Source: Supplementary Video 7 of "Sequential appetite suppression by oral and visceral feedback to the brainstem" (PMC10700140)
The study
The authors record and manipulate two cell types of the caudal nucleus of the solitary tract (cNTS), PRLH neurons and GCG neurons, in awake mice, to ask how signals generated during eating are represented there and what the cells do in feeding behaviour.

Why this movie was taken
Fibre photometry gives only a population signal, so single PRLH neurons were imaged by microendoscopy. A Prlh-cre mouse expresses the calcium indicator GCaMP6s in cNTS PRLH neurons (greyscale, brighter when calcium rises), viewed through an implanted 0.5 mm wide GRIN lens. The mouse, food-deprived overnight, is head-fixed with its lower body restrained to limit motion, and gets brief access (5 s in the experiment described) to a sipper of Ensure, a liquid diet; this is the first bout. Single panel. Videos were acquired at 20 Hz, then downsampled and motion-corrected. The playback speed, the moment of sipper access and a scale bar are not given in the material available.

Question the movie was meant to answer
Does calcium in individual PRLH neurons change around a bout of Ensure drinking, and if so in which cells, when and for how long?

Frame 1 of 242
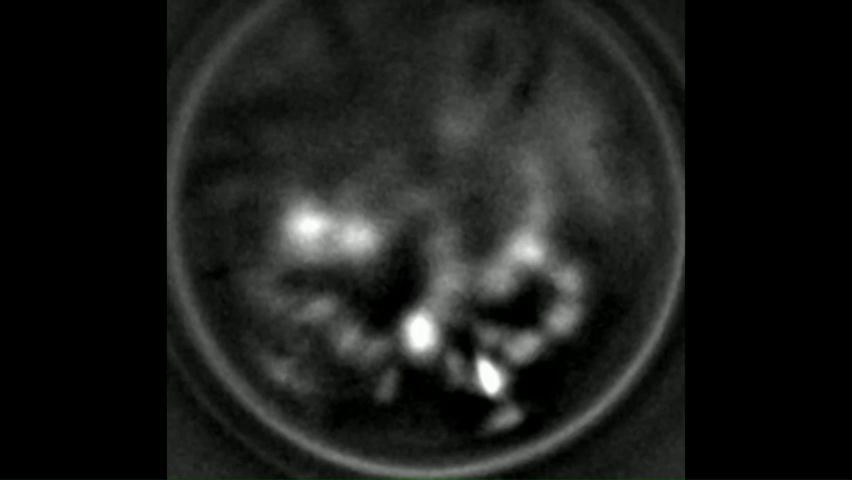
The cells here are PRLH neurons of the caudal nucleus of the solitary tract, the brainstem station where vagal afferents deliver stretch and nutrient signals from the stomach and intestine. Other work shows that these glutamatergic cells, which make prolactin-releasing hormone, restrain feeding when activated. Mouth and taste signals could also reach them through less direct routes, and those would arrive within seconds, whereas gut signals should build as food accumulates. A short first bout of Ensure in a fasted mouse therefore asks which cells respond, and whether their calcium follows the drinking itself or outlasts it. Firing opens voltage-gated calcium channels, and GCaMP6s reports the calcium that enters, rising within a fraction of a second and decaying over a second or more.

At this moment the population is uneven. A few somata, including an adjacent pair and two compact cells, are bright, a cluster of neighbours is intermediate, and much of the remaining field shows only diffuse glow, probably from neuropil and out-of-focus cells. One frame cannot separate ongoing activity from high indicator expression or better focus, so the bright cells need not be firing and the dim areas may hold quiet neurons. Whether the mouse has reached the sipper yet is unknown, so I treat this as a provisional baseline.

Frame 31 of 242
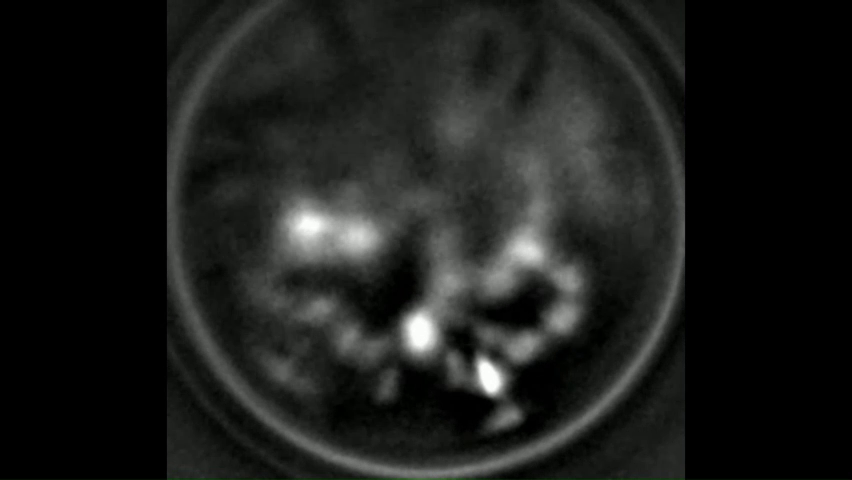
The PRLH neurons hold steady calcium over this interval. The bright adjacent pair, the two compact cells and the ring of intermediate neighbours keep the same relative brightness, and no dim cell lights up. No visible wave of excitation has reached these cells, so either the fasted mouse is not yet drinking or any input is too weak to raise somatic calcium detectably.

The steadiness bears on the earlier question about the bright cells. Isolated bursts would probably appear as a rise and slow decay, and none does, so their brightness more likely reflects strong indicator expression, good focus or regular tonic firing, which GCaMP6s would smooth into a plateau. The two compact cells look close to display saturation, so small increases there could be missed. The dimmer neighbours are the better place to look for a response, and this stretch now serves as a firmer working baseline, though sipper timing remains unknown.

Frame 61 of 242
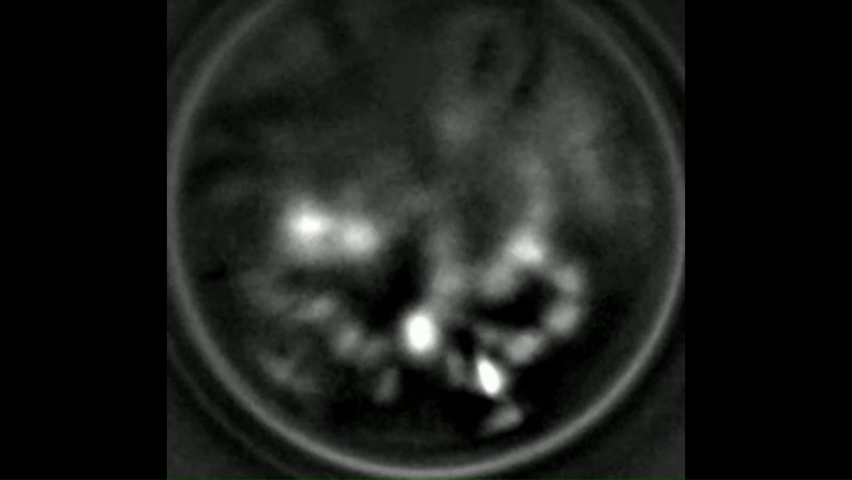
The PRLH neurons remain at baseline: the bright pair, the two compact cells and the ring of intermediate neighbours keep their brightness to within a few percent, apart from a slow dip and recovery of about 10% in one ring cell, and no dim cell lights up.

A quarter of the movie has now passed without a detectable somatic transient, so spontaneous bursting large enough for GCaMP6s to register must be sparse in this fasted animal, at least among the cells in focus. That would suit neurons that depend on ingestion-related input for strong drive, though weak or steady firing could still go unseen. In a companion recording of the same field with no food offered, individual cells drift by several percent and several sometimes rise together. A small shared rise would therefore not be evidence of a response to Ensure; a response would have to be larger than that.

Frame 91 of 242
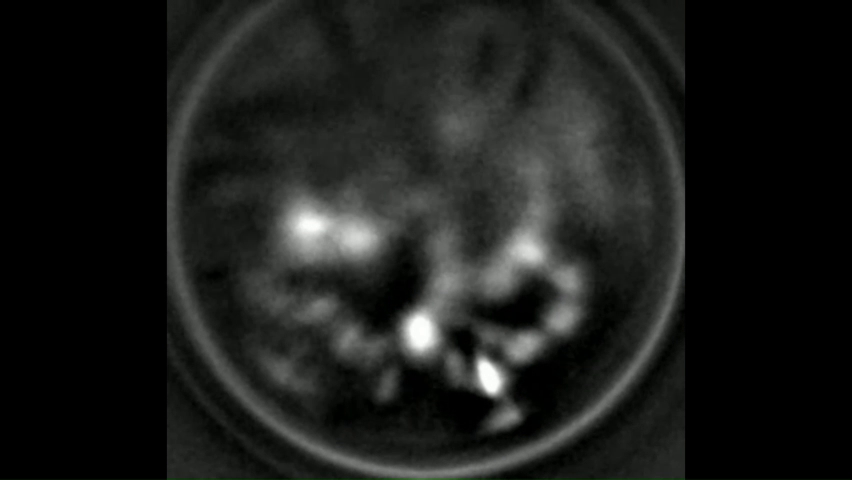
The PRLH neurons have not visibly changed: the bright pair, the two compact cells and the intermediate ring keep their relative brightness, and no dim cell is recruited. The faint differences among the ring cells and in the diffuse glow are within flicker, so I do not count them as responses.

More than a third of the movie has now passed without a clear somatic transient. An overnight fast should leave the stomach nearly empty, so vagal stretch and nutrient input to these cells is probably low, which would fit this quiet, though nothing here measures that input. The steady diffuse signal also gives no hint of a shared rise in neuropil or out-of-focus cells. If the sipper has not yet arrived, this is simply a longer baseline. If the mouse is already drinking, the in-focus cells are either unresponsive or slow to respond.

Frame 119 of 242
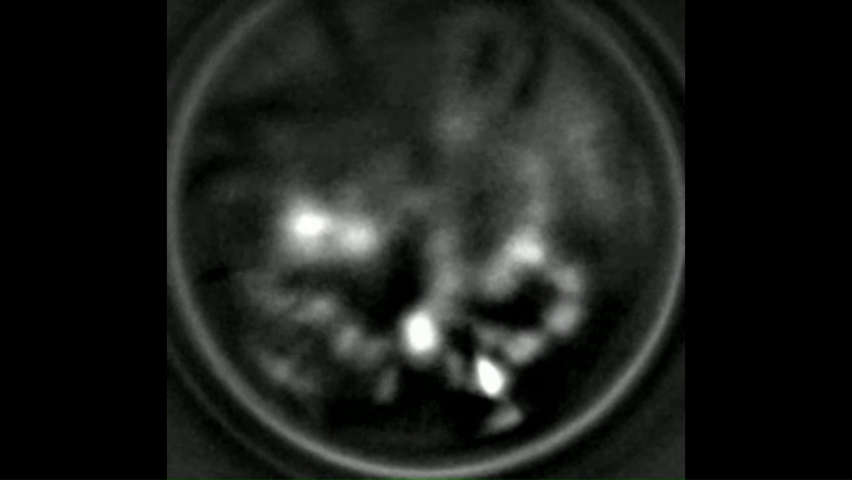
Late in this interval several PRLH neurons brighten slightly together, after a long quiet stretch. Both cells of the pair, the two compact cells, the ring cell farthest from them, the chain of dim cells leading from the pair to the nearer compact cell, and the diffuse glow beyond the ring each rise by about 2 to 15% over roughly a dozen frames and then level off. Not all of the field takes part: part of the ring barely changes and the dim tissue away from the cells gets no brighter, so this is not a uniform gain in brightness.

The cells and the lens rim stay still, so sideways movement does not explain it, although a very small change of depth could. A weak shared input, such as arousal, would fit. Yet in a companion recording of the same field with no food offered, several of these cells make a joint rise of similar kind and size, so I read this as probably a spontaneous fluctuation and not a response to food. The compact cells and the brighter pair cell are near display saturation, so their true change may be larger. If drinking has begun, a growing input should carry the cells beyond this small step.

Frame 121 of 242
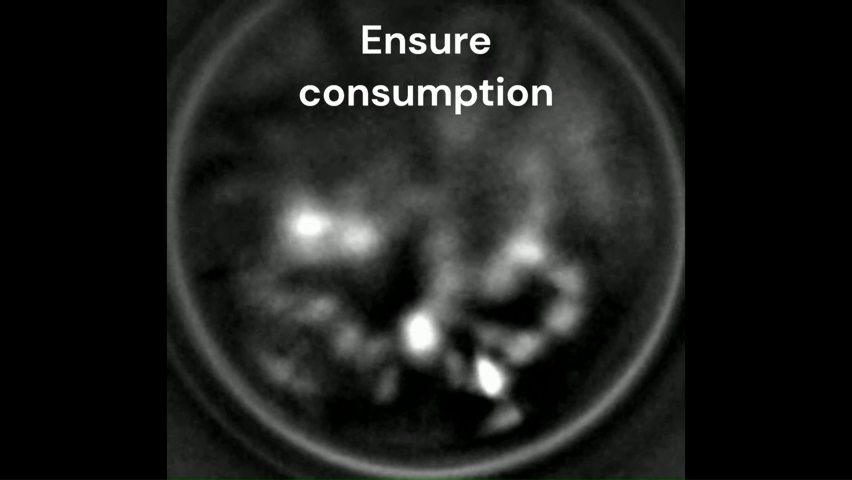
The mouse has now begun its Ensure bout, according to the label that appears between these two frames, and the PRLH neurons enter it without a further step. The bright pair, the two compact cells and the ring all hold the slightly raised level they reached just before, and no dim cell is recruited.

The label settles the earlier doubt: the preceding stretch was probably all pre-consumption baseline, so its quiet says nothing about whether these cells respond to food. The small shared rise came before the label, by about 0.5 to 1.3 s if the label marks the 5 s access. It could reflect anticipation or arousal as the sipper arrived, but a rise of this size also occurs in the same field with no food, so it is weak evidence for either. Two frames are too few to expect a response, since taste signals must pass through brainstem relays and GCaMP6s needs time to brighten. A rise within the next few seconds would favour mouth-derived input, because little Ensure could yet have filled the stomach. A later, sustained rise would fit gut feedback better.

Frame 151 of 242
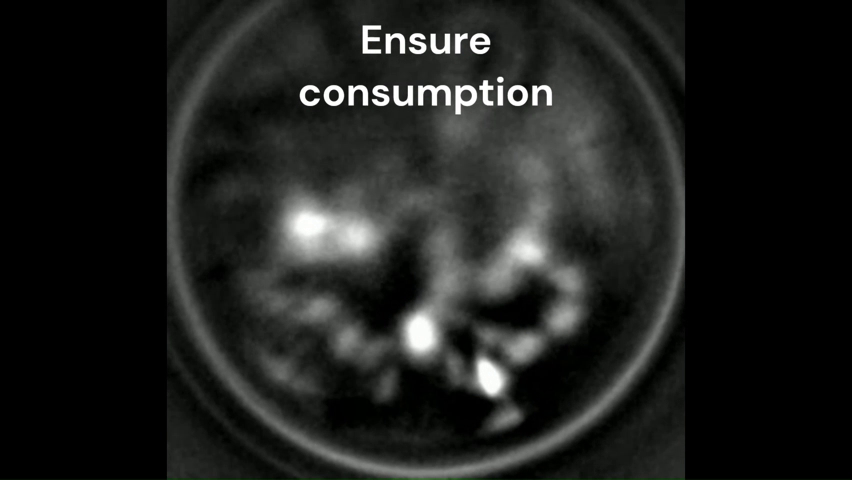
The PRLH neurons have not yet mounted a clear calcium response, although the movie labels this whole interval as Ensure consumption. The two compact cells and the intermediate ring stay near their pre-drinking level, and no dim cell is recruited. The dimmer member of the adjacent pair, together with the glow around both cells, looks slightly fuller by the end. That could be the start of a rise in calcium, but it is barely above flicker, and a small movement of the brainstem during licking could produce the same change by altering focus.

Any mouth-derived drive has therefore not produced a strong, synchronous burst at bout onset in the cells in focus. It may be building slowly, reaching only some cells, or still be too weak to see. The playback speed is unknown, so I cannot convert this lag into seconds or use it to rule out a taste-driven response. If the pair is truly responding, it should keep brightening while its neighbours stay steady.

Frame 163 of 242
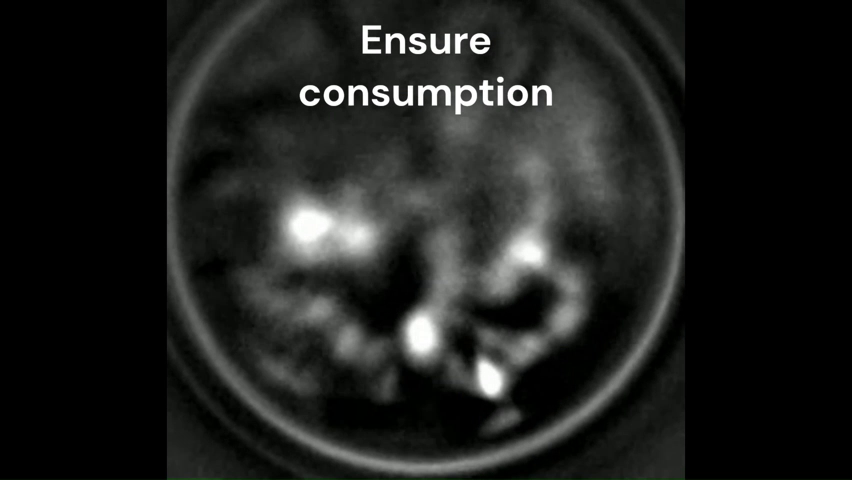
A selective, gradual calcium rise is probably under way in some PRLH neurons as drinking continues. Before the tissue visibly moves, the dimmer member of the pair keeps climbing to about 10% above its early baseline, its brighter partner's core fills further into saturation, and the first two chain cells reach about 20% above theirs. The ring cell farthest from the compact cells also brightens. Each of these goes beyond the slow drift seen in the same field without food. Meanwhile the adjacent outer ring cell starts to fade while its next neighbour holds, so the change is not a uniform gain.

In the last few frames the brainstem shifts, and the lens rim is displaced by about 6 µm relative to the cells, taking the rim as 0.5 mm across. The ring cells nearest the compact cells and the small cell near the lens edge become fainter and less distinct at that moment, most likely through lost focus during a lick or swallow and not lost drive. The gains made before the shift are the better evidence for real calcium entry. Their slow climb a few seconds into the bout would suit mouth-derived input that builds over repeated licks; the companion photometry movie also shows the PRLH population rising gradually over about 5 s of licking. A slow change of depth remains possible.

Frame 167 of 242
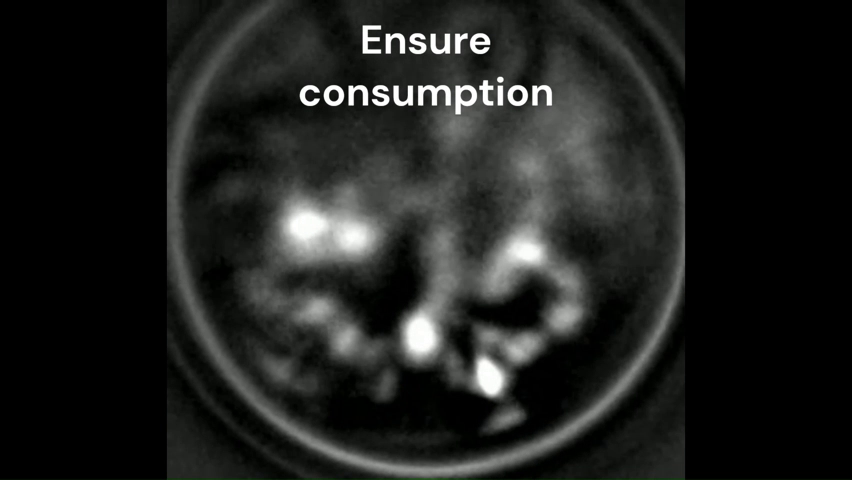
Many PRLH neurons step up in brightness together here, but at the same moment the brainstem moves under the lens, so the step cannot be assigned to calcium alone. The dimmer pair cell, the first two chain cells, the outer ring cell next to the fading one and the ring cells nearest the compact cells all end brighter than before the shift, the chain cells by roughly 15 to 20%. Two previously dim spots, one beside the pair and one beyond the ring, become distinct. The outer ring cell that faded stays dim, and part of the stalk of signal leading to the nearer compact cell dims.

The rim swings part of the way back but stays about 3 µm to one side of where it began, so the focal plane may also have settled at a new level, probably after a lick or swallow. The recovery of the small cell near the lens edge, which only returns to its earlier brightness, is best read as refocusing. GCaMP6s can brighten within a fraction of a second, so an abrupt rise is not impossible for calcium, and the cells that overshoot their earlier level include some that were already climbing. Simultaneous gains and losses among neighbours, however, are what a change of depth would give. Further growth once the tissue is still would favour calcium.

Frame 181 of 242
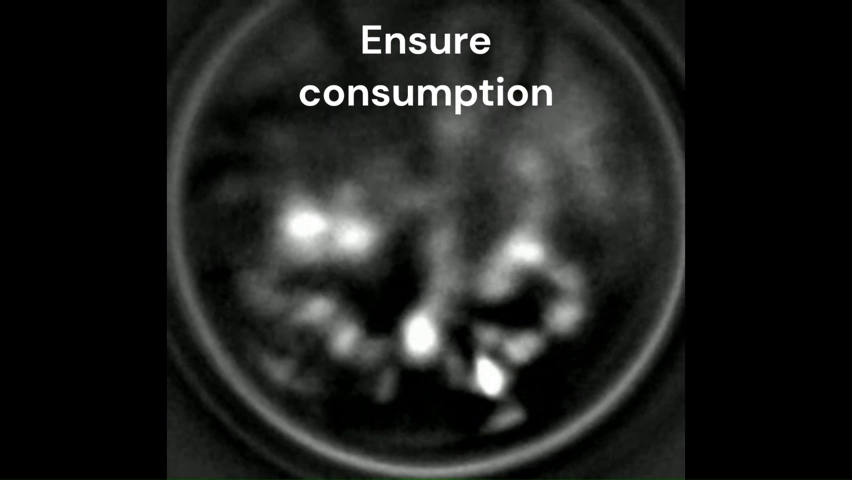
Most PRLH neurons hold their raised level while drinking continues, and a few keep climbing. The pair, the two compact cells and the outer ring cells barely change, and the two newly distinct dim spots persist. The second chain cell gains a further 10% or so, and the limb of the ring on the side facing the pair gains about 15%, steadily over the interval.

The cells and the lens rim stay within about 1 to 2 µm here, so this continued growth is harder to blame on the earlier shift and supports ingestion-related drive in those cells. The flat cells are less informative, because a stable new focus, sustained firing or display saturation would all look the same.

If the label marks only the 5 s access described for this experiment, the whole bout so far has lasted just under 5 s. The PRLH population in the companion photometry movie takes about that long to reach its plateau, so a gradual rise rather than a sharp burst is what a mouth-driven response would be expected to look like. Little Ensure would have reached the stomach, so a slower gut-driven response remains untested.

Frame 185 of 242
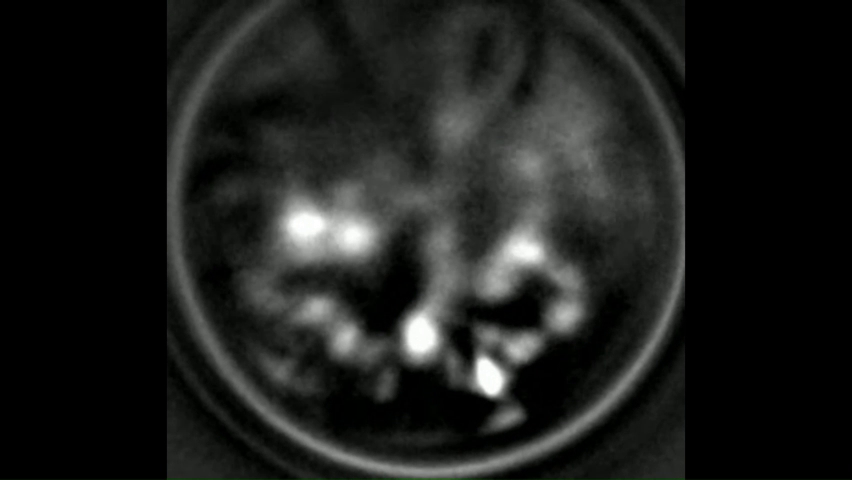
The labelled Ensure bout has just ended, and the PRLH neurons leave it at the level they held through its later part. The label disappears at the last step, while the adjacent pair, the two compact cells, the chain and the ring keep their calcium signal. The diffuse glow now exposed where the label sat cannot count as recruitment, because that tissue was hidden during the bout.

An unchanged signal at the offset is expected either way, since GCaMP6s takes a second or so to decay and neural firing can outlast the licks. In the companion photometry movie of later bouts, the PRLH population keeps rising for a couple of seconds after brief licking stops and stays near its peak for several more. If the same holds here, persistence over the next few seconds would be expected of a true response and would not point to a changed focus. A loss as soon as drinking stopped would suggest drive tied to each lick. If the label spans 5 s, the remaining frames cover roughly 4 to 5 s, probably too little to judge slow gut feedback.

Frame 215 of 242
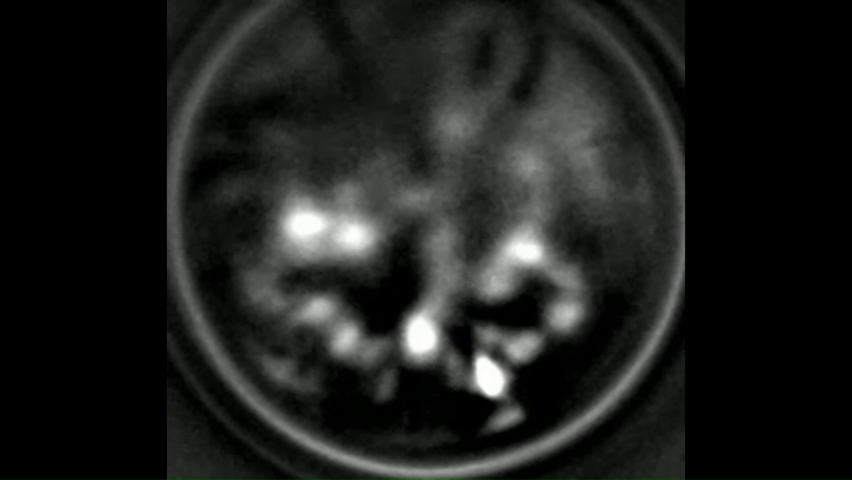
The PRLH neurons keep their raised calcium signal after the bout, and some rise further. The partner cell of the pair and the outer ring cell beside the faded one hold or gain slightly, and the second chain cell grows by about 10%. The first chain cell also grows, peaking about a second after drinking ended and then easing, but it follows small movements of the lens rim closely enough that I would not call its peak calcium. The third chain cell, which had been dim throughout, begins a slow rise.

If the label spans 5 s, about 2 to 2.5 s have now passed without it. A signal that followed each lick should have begun to fall, since GCaMP6s fades over about a second, so either firing outlasts drinking or a stable new focus holds the brightness up. The first is plausible: in the companion photometry movie the PRLH population stays near its peak for several seconds after a short bout. Residual taste, swallowing or recurrent excitation could sustain it; early gut feedback is possible but less likely so soon. The second chain cell's continued gain while the rim drifts out and back favours calcium over focus, though not decisively. A small decline could be hidden in the near-saturated compact cells and pair cores.

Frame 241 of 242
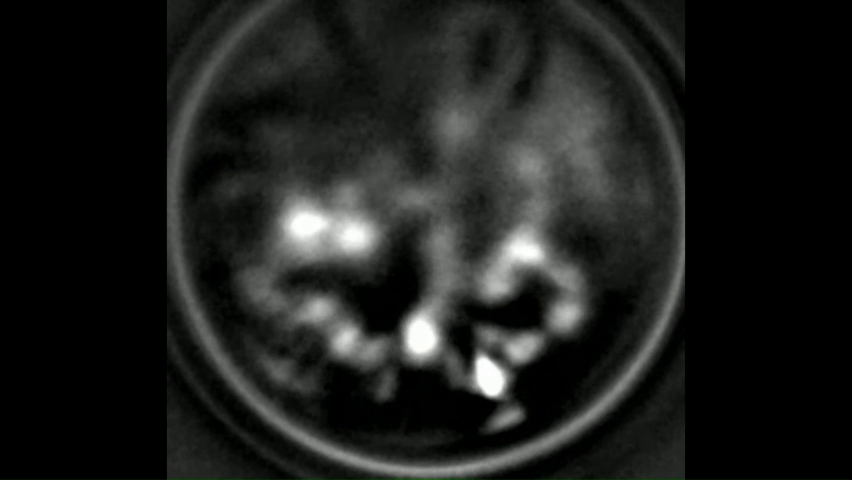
The PRLH neurons reach the end of the movie with most of their raised signal intact and one late addition. The third chain cell, next to the nearer compact cell, brightens by about 25% over this interval, to roughly 40% above its pre-bout level and well outside its range in the same field without food. The second chain cell stays at its highest level, the ring limb facing the pair is still creeping up, and the first chain cell slips slightly. The faded outer ring cell partly recovers in the last few frames.

If the label spans 5 s, about 4 to 5 s have passed since drinking ended. Cells that join late while others hold suggest that PRLH neurons have staggered time courses, perhaps through different mouth, swallowing or recurrent inputs. The lens rim is still offset from its starting place and drifts by 1 to 3 µm, so slow focus change could contribute. The population needs roughly 10 s to subside in the companion photometry movie, so the lack of decay here is not evidence against a response.

The visible record therefore gives several candidate responders to this first bout, none beyond doubt. Baseline-normalised traces from each cell over repeated bouts could separate calcium from movement. Slow gut feedback remains untested, because little Ensure has had time to accumulate.

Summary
PRLH neurons in the cNTS sit where mouth and gut signals can reach feeding circuits, and activating them restrains eating. GCaMP6s reports their firing indirectly, as calcium.

Playback speed is unknown, so times in seconds assume that the consumption label (frames 121 to 184) marks 5 s of access. For the first 8 s the fasted mouse's PRLH neurons showed only slow drifts of several percent. About 1 s before the label several rose together by about 2 to 15%, which the same field also does without food.

From about 2 s into the bout, the pair's dimmer cell, the first two chain cells and the ring cell farthest from the compact cells climbed gradually. At 3 to 3.6 s the brainstem shifted by about 6 µm and many cells stepped up at once. Afterwards the second chain cell and the ring limb facing the pair kept growing, and the third chain cell joined 2 to 4 s after drinking ended. Most gains persisted to the end.

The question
The movie answers this partly. Several cells are candidate responders. The strongest are the second chain cell, about 75% above its early baseline in displayed brightness by the end, the first chain cell and the ring limb, each about 45 to 60% above at their highest, and the third chain cell, about 40%. The pair's dimmer cell and the ring's far cell gain 15 to 20%, partly limited by saturation. One outer ring cell fades by about 10%, and others change little. In a companion recording of the same field without food, these cells vary much less. The onset is gradual, about 2 s into the bout, and the duration exceeds the 4 to 5 s recorded after it. Photometry in freely moving mice has a similar course, rising over about 5 s and outlasting short bouts by several seconds.

Two limits remain. The largest single step coincides with tissue movement, and the lens rim never returns to its starting place, so focus contributes an unknown share. One bout cannot show that Ensure, and not licking movement or arousal, was the cause.

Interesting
First, neighbouring PRLH neurons may respond in opposite directions: the far ring cell brightens while the adjacent outer cell fades, and the fading starts before the tissue visibly moves. They could receive different inputs, or lie at different depths. Confidence is low. Repeated bouts with a calcium-independent reference fluorophore would separate these.

Second, the signal outlasts drinking and cells join at different times, the third chain cell only after the bout. Residual taste, continued swallowing, recurrent excitation or early gut input might sustain firing. I am confident of the persistence, not its cause. Longer recordings comparing drinking, dry licking and intragastric Ensure would help.

Third, PRLH cells sometimes rise together slightly without food. Shared vagal or arousal-related input could do this, as could small depth changes with breathing or posture. Restraint and other stressors raise Fos in these cells in other work (PMC11773474), so the restrained mouse may not offer a silent baseline. Confidence is low. Recording breathing and pupil size alongside the cells would test it. The black gaps between cells are darker than the area beyond the lens rim, so they are probably background subtraction and not evidence of vessels.

